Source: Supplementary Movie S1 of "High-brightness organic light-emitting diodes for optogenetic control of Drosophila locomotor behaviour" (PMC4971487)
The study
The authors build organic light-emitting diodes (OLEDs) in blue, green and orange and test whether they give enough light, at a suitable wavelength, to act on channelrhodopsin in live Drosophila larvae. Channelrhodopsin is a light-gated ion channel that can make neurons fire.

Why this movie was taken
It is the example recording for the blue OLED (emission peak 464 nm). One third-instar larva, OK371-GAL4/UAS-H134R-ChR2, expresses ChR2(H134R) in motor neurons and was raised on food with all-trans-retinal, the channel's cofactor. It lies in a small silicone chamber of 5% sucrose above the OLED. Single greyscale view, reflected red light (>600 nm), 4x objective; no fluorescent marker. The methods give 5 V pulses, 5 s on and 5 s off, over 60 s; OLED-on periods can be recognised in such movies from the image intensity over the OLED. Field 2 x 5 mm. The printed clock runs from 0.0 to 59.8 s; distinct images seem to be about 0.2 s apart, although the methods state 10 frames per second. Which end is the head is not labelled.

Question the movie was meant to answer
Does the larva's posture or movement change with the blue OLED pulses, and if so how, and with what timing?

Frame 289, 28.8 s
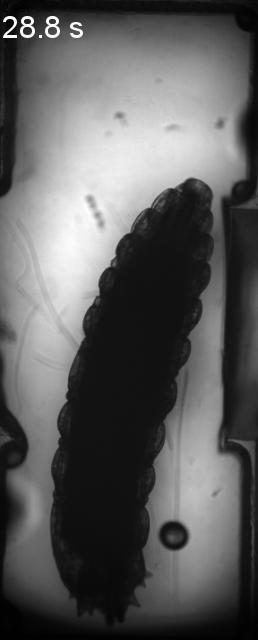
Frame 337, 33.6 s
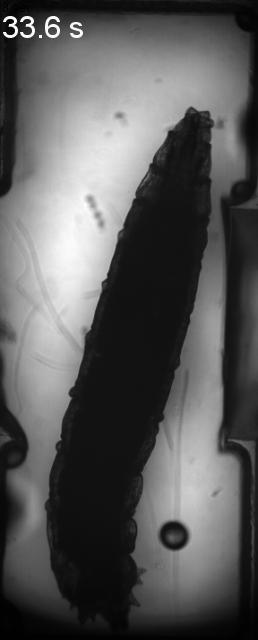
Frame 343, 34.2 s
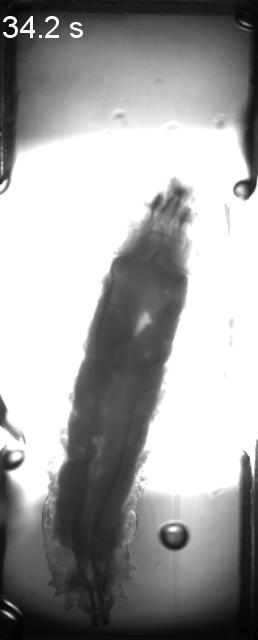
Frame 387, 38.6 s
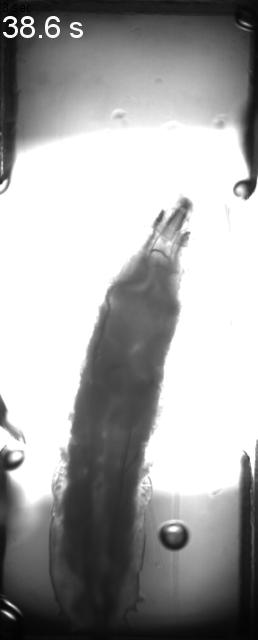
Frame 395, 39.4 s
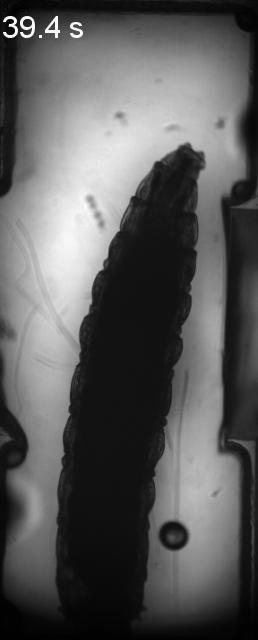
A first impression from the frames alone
The contraction gives way under steady light, first at the head, and only after the first pulse. Seen: in pulse 1 the head stays almost still under light until at least 8.5 s. From pulse 2 onward it re-emerges before light-off. In pulse 5 the head and its skeleton slide out of the thorax while the trunk stays drawn back, and roughly two-fifths of the shortening is lost. Peak shortening in pulses 4-6 stays near a fifth of body length. Inference: endurance fails without matching loss of peak, and it fails locally. Desensitisation that is complete within each pulse would predict a sag in pulse 1 too, so a process that accumulates across pulses fits better. Candidates are incomplete ChR2 recovery in the 5 s dark, synaptic depression, thoracic muscle fatigue, or trunk pressure pushing out a weaker front. Active head movement by the larva is an alternative.

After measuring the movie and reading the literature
Head slips forward during later light-driven contractions
In one fly larva the first five-second flash kept the body contracted to the end, but in the last four of six flashes the head slowly pushed out again while the light was still on; the cause was not tested.

First, the limits. This is one larva and one movie. The tests that would show cause (other larvae, varied dark intervals, nerve or muscle recording) cannot be run here, and the paper's other blue example trace, Fig. 3a, shows no clear sag in six pulses.

When motor neurons carrying channelrhodopsin are lit, a larva shortens along its whole length. In this larva the head slid out again while the light was still on in four of six pulses (P3-P6), weakly and late in P2, and not in P1. From 1.1 to 4.9 s the head segment changed by 3, 12, 49, 60, 44 and 50%, and the result survived moving every landmark at random by up to 5 px. The lamp did not dim, and the first dark frames show the same head position, so glare is excluded.

The first reader's wording is too sharp. The change is graded: the segment behind the head also lengthens by 13-17% in P4-P6, while the rest of the trunk changes by -9 to +4%. Mid-trunk thins late in P5 and P6, the tail end rolls in P5, and P4 and P6 include bending. The head began more retracted in P3-P6, so part of the gain is return from a deeper position.

Darkness gives a comparison. After light-off the head tip reached half-recovery before body width in five of five dark phases, and recovery was faster after P4-P5 than after P1-P2. Against a simple trend, the speed-up stops after P4, total thinning follows no order, and after P1 the larva stayed short and entered P2 partly contracted. The tip measure also includes elongation of the whole body.

I infer that in this larva the contraction weakens with use and that release begins at the front, lit or dark; I put this at 0.45. Active movement is a serious rival at 0.3, and changed starting posture is possible. Channel, neuron, synapse and muscle cannot be told apart. Fast channel inactivation alone is too quick.

All four figures and the supplement were viewed. Fig. 4a shows a slight late rise in blue and a clearer one in green, not discussed; nothing separates head from trunk. The nearest paper, PMC13183466, uses the same light cycle and reports sustained contraction. What remains new is a front-to-back pattern that changes from pulse to pulse in one larva: a modest case of a known kind.

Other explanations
Active head and body movement by the larva, with or without weaker drive: 0.3. For: asymmetric bending in P4 and P6, tail roll in P5. Against: head rise is smooth and starts at 1-2 s in 4 of 4 pulses P3-P6. Not separable from the best explanation by video. 
Changed posture and starting state rather than use (P2 begins partly contracted, larva shifts down the chamber, deeper head retraction later): 0.12. Not tested. 
Passive hydraulics, trunk pressure pushing out a weak front: 0.07. For: trunk length nearly unchanged in P3 and shorter in P4. Against: late thinning of trunk. Pressure not measured. 
Failure local to the thorax: 0.04; the same order in 5 of 5 dark phases makes it unnecessary. 
Fast ChR2 desensitisation alone, OLED dimming, or glare/sliding: 0.02 together. H134R half-inactivation about 46 ms in cardiomyocytes; lamp halo steady; head-trunk difference survives landmark jitter.

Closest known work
Nearest: PMC13183466 (opened, passages): motor neuron ChR2 under OK371-GAL4, same 5 s on/5 s off cycle; reports immediate, sustained contraction that ceases only with light, and compares first with last cycles over 20 min to test endurance. Same: preparation and the idea of decline with use. Differs: whole-larva perimeter; no regional or within-pulse sag in the passages read. 
PMC4971487 (opened): source; head-tail distance only; late rise in Fig. 4a. 
PMC8448166 (opened, passages): H134R and other channels inactivate, recover over seconds and give less current on repeated use; cardiomyocytes. 
PMC10239822 (opened, passages): larval motor neuron model with sodium-pump after-effects of a 5 s stimulus lasting tens of seconds; candidate mechanism only. 
PMC9425970 (opened, passages): repeated light-driven larval contractions with CsChrimson; no regional kinetics in passages read. 
PMC6029800, PMC8134441, PMC7721879: seen as search results only, not opened. 
Left as new: the front-to-back pattern and its change from pulse to pulse, in one larva.

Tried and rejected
Row-width kymographs mixed sliding with shape change. Widths at fixed distance from the head tip shift as the head protrudes; replaced by widths at tracked trunk landmarks. Single landmark placement was checked by jitter and held, widest for P5. OLED dimming rejected. Fig. 3a as the trace of this movie rejected. A strictly local head failure was dropped because the next segment lengthens too. Percent loss of shortening could not be measured.

